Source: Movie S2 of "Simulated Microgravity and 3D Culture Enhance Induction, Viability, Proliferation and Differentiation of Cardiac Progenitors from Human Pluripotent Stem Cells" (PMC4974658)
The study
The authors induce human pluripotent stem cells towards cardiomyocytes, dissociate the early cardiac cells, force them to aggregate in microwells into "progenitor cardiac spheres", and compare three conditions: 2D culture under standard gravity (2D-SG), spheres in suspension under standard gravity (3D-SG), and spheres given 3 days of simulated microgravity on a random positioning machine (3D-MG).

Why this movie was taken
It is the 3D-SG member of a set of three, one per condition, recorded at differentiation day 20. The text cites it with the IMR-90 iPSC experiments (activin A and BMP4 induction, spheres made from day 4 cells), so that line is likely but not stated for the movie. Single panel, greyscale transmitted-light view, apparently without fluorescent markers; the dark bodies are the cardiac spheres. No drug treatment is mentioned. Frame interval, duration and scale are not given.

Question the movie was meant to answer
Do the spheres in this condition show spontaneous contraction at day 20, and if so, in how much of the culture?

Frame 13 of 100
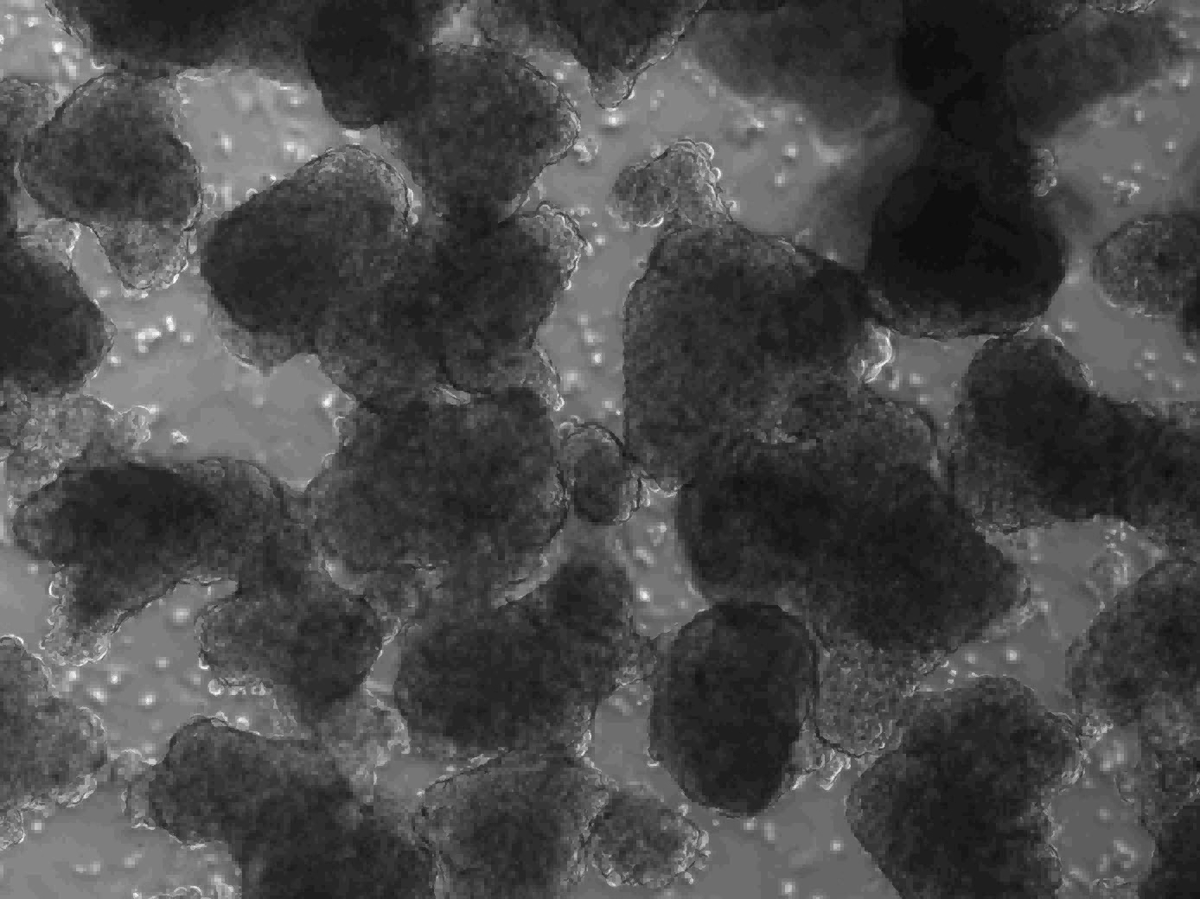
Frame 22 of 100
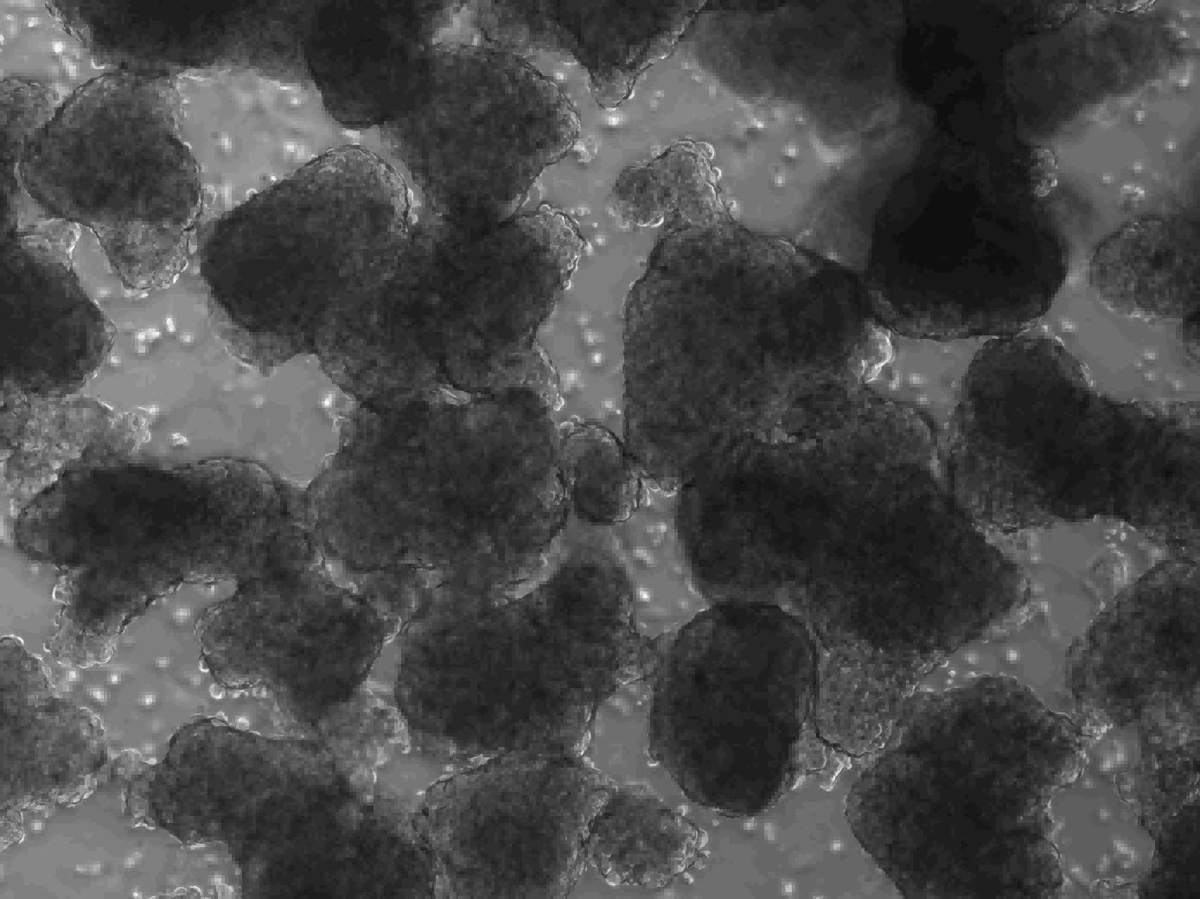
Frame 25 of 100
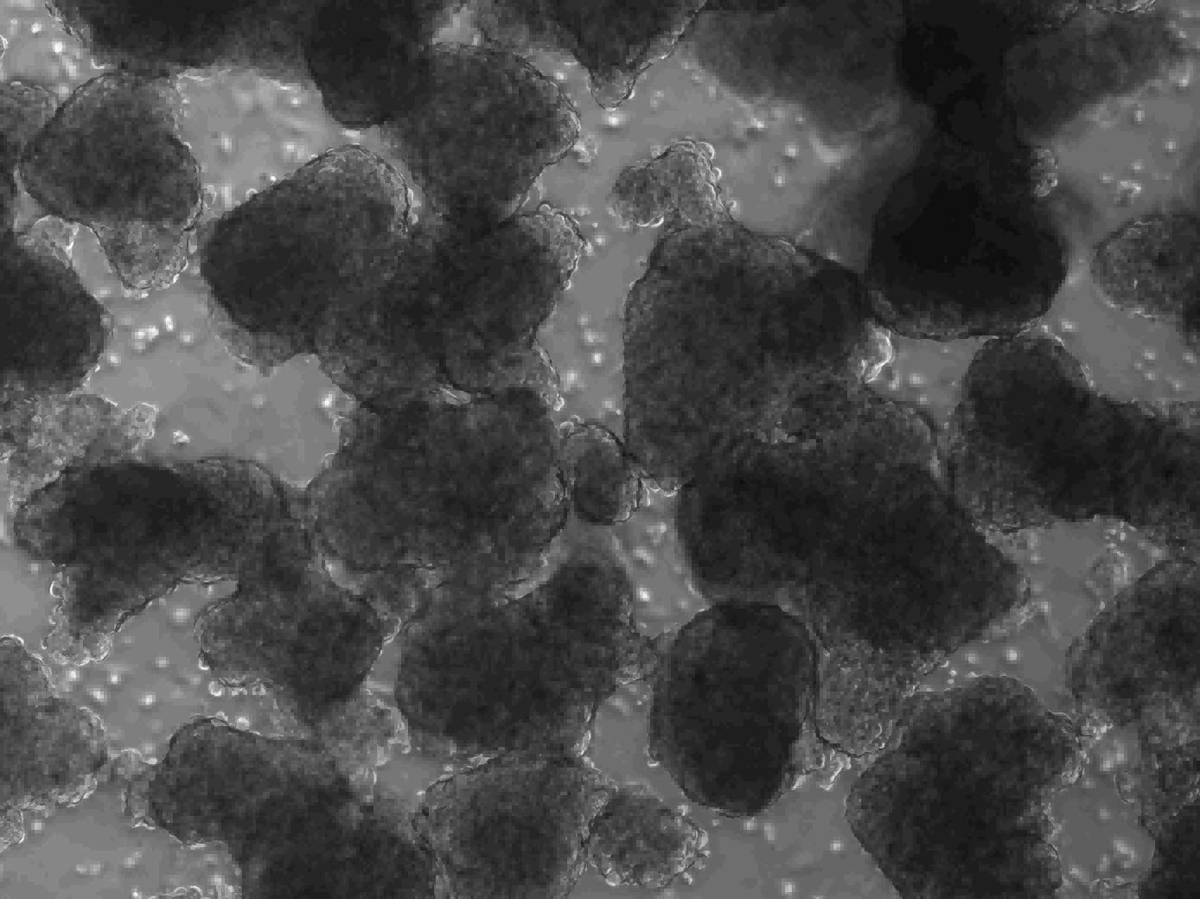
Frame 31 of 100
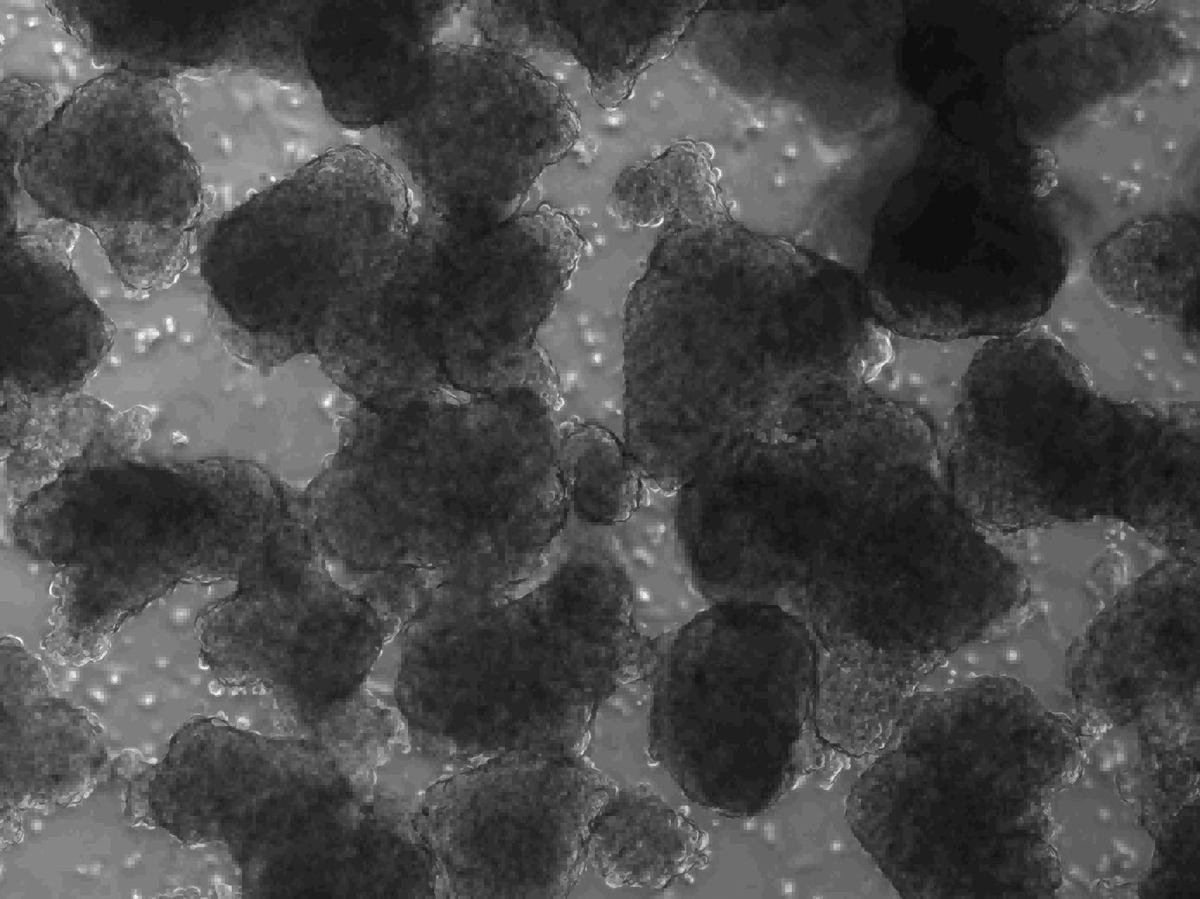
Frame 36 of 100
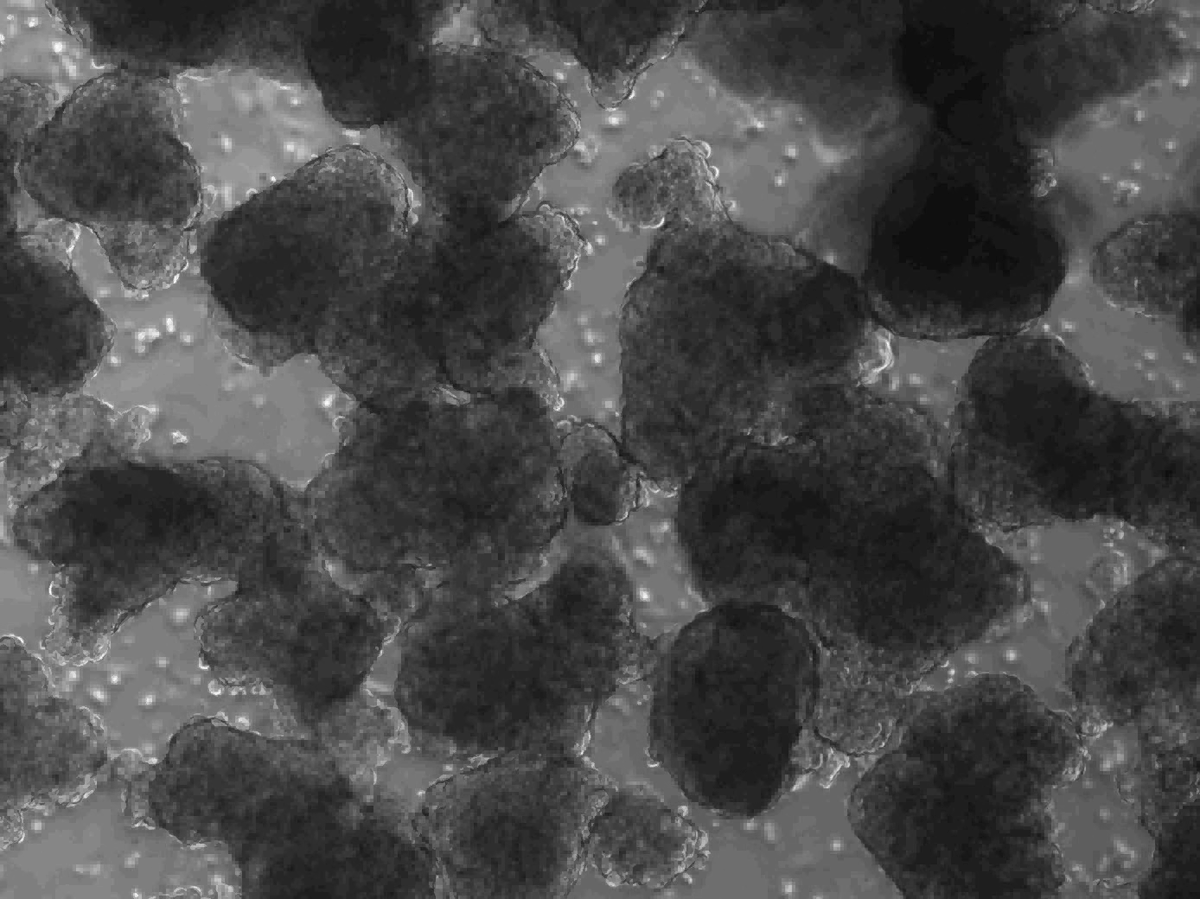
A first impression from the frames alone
The whole lobed mass beats only in the cycles when the central tissue beats; its lower lobe beats in every cycle. Seen: the lower lobe moves at about frames 16, 41, 64 and 88, at intervals of 23 to 25 frames. The central masses beat at about 37 and 60, and the upper part of the lobed mass follows at about 40 and 63. Near 16 and 88 the central masses give no full beat, and only the lower lobe bulges. The recording therefore contains two cycles with central activity and two without, and the upper-lobe twitch appears only in the first kind. Inference: this weakens the explanation of two unrelated pacemakers with similar periods. It fits either a central beat that recruits the upper lobes electrically or by stretch through the wedged sphere, or a common hidden driver. The lower lobe would keep its own clock and fail to excite the tissue joined to it, which resembles one-way or blocked conduction at a junction. Two cycles of each kind are few.

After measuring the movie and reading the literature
One heart sphere beats while its neighbours skip
In one cluster of touching lab-grown heart spheres, one sphere contracts four times at a near-steady rhythm while the spheres it leans on contract only twice, both times a few frames after a neighbouring mass beats, but two shared beats cannot show that one triggers the other.

The tests that would show cause (calcium or voltage imaging, pacing each part, cutting the contact, many cycles) cannot be run on this movie. What follows is timing in one cluster.

The observation holds. The lower lobe contracts in 4 of 4 cycles, half-rising at frames 15.3, 40.8, 63.6 and 87.1 with local strain of about 1.2% each time. It therefore contracts itself and is not pulled. The upper part and left lobe contract in 2 of those 4 cycles, at 39.5 and 62.0; in the other two, upper strain is at noise level. The central masses beat fully in the same 2 cycles, at 35.4 and 58.5. Three other tracking settings give the same onsets within about 0.2 frame. Smaller central movements near 8 and 77 coincide with other neighbours' beats and look like drag.

The "lobed mass" looks like touching spheres, with a gap and dark border above the lower one. A separate pacemaker there is unsurprising, and I hold it at about 0.9.

Whether the central beat recruits the upper lobes is undecided. Against the proposed wedged-sphere route, that sphere moves with the central mass and pushes the lower lobe, yet the lower lobe contracts last, 1.3 and 1.6 frames after the upper part, and beats twice without any push. Two coincidences are also weak: 14 of 55 pairs of event trains in this field match on every beat within six frames, and in the microgravity movie three of four strain events of a distant body fall within three frames of another's beats. But one count went against chance. Only 6 of the 55 pairs keep a steady lag, and all 6 are near neighbours. That made me lower "no link" to 0.40, with central recruitment and a hidden driver at 0.30 each. The detector misses some beats, so this count is rough.

One-way passage from upper part to lower sphere remains possible: 2 of 2 upper beats are followed, and 2 of 2 solo lower beats excite nothing. The lower sphere's intervals (25.5, 22.8, 23.6) show no clear reset.

Runs that stop occur elsewhere: one sphere in the microgravity movie fires five times and falls silent; three regions of the 2D movie skip nothing.

In the text passages, Figs 1-4 and supplementary pages I opened, the paper says only that almost all spheres beat; still images show merged spheres, without timing. The nearest known result, PMC8313529, shows joint beating of compressed cardiac spheroids that comes and goes; PMC5929561 shows delay or block through a fibroblast spheroid. What is left is one unforced example, a modest new case of a known kind.

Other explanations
1) Central beat recruits the upper lobes, electrically or by stretch: about 0.30. FOR: 2 of 2 central beats followed, similar lags, steady lags are found only among neighbours. AGAINST: the visible push lands on the lower lobe, which responds last and also beats in 2 cycles without it; the knob is about 50 px from the central mass with no contact visible. The wedged-sphere route is disfavoured; bulk push, fluid motion or out-of-focus contact stays open.
2) Common hidden driver: about 0.30. FOR: central, right and oval masses move within about 0.3 frame, partly perhaps drag; tissue continues outside field and focus. AGAINST: none identified. The top-right mass precedes both central beats but also beats twice alone, and its lead changes from 3.0 to 1.1 frames.
3) Upper part triggers the lower lobe in the 2 shared cycles while the lower lobe's 2 solo beats never excite the upper part (one-way block): about 0.2, can hold with any of the above. FOR: lags 1.3 and 1.6, stable to tracking settings; chance of both lags within 0-2 frames 3%, and also this alike 1.3%, under independent placement. AGAINST: intervals 25.5, 22.8, 23.6 show no clear reset; two events; chosen after the fact.
4) Lower lobe merely dragged at 16 and 88: rejected, strain equal in 4 of 4 beats.

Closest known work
Nearest: PMC8313529 (passages read). Pairs of human iPSC cardiac spheroids beat independently uncompressed; under compression, without direct contact, they beat together with regular, irregular and temporarily arrested periods. Same: joint beating of spheroids that comes and goes. Differs: imposed compression, controlled pair.
PMC5929561 (passages read): fused cardiac myocyte spheroids conduct across within 20 ms after 7 h of fusion; a fibroblast spheroid between them delays conduction, or blocks it in 9 of 35. Same: delay or block between joined spheroids. Differs: paced, fibroblast centre, voltage-mapped.
PMC8178324 (passages read): two attached cardiomyocyte clusters synchronise at a longer interval and recover on separation. Differs: stable synchrony.
PMC5797104 (passages read): theory of mechanically driven cardiomyocytes, bursts of entrained beats and quiet intervals. Differs: single cells and a probe.
PMC4700458 (passages read): stem-cell cardiac clusters activate in under 15 ms typically. Differs: within single clusters.
PMC12900431: search opening only.
LEFT AS NEW: one unforced example of a sphere beating in every cycle while touching spheres skip 2 of 4.

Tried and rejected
Whole-field frame difference: mixes many spheres. Displacement alone: cannot separate contraction from drag, so local strain used. Drag as the cause of the lower lobe's beats: rejected. Wedged sphere as an independent beater: it moves with the central mass. Top-right mass as driver: varying lead, two beats alone. Bean-shaped sphere as trigger of the lower lobe: first once, after it once. Repeated frames: none. Automatic strain detector for all bodies: incomplete, as it finds none of the beats seen by displacement in the left sphere and one in the right-hand mass, so the 55-pair count is rough.

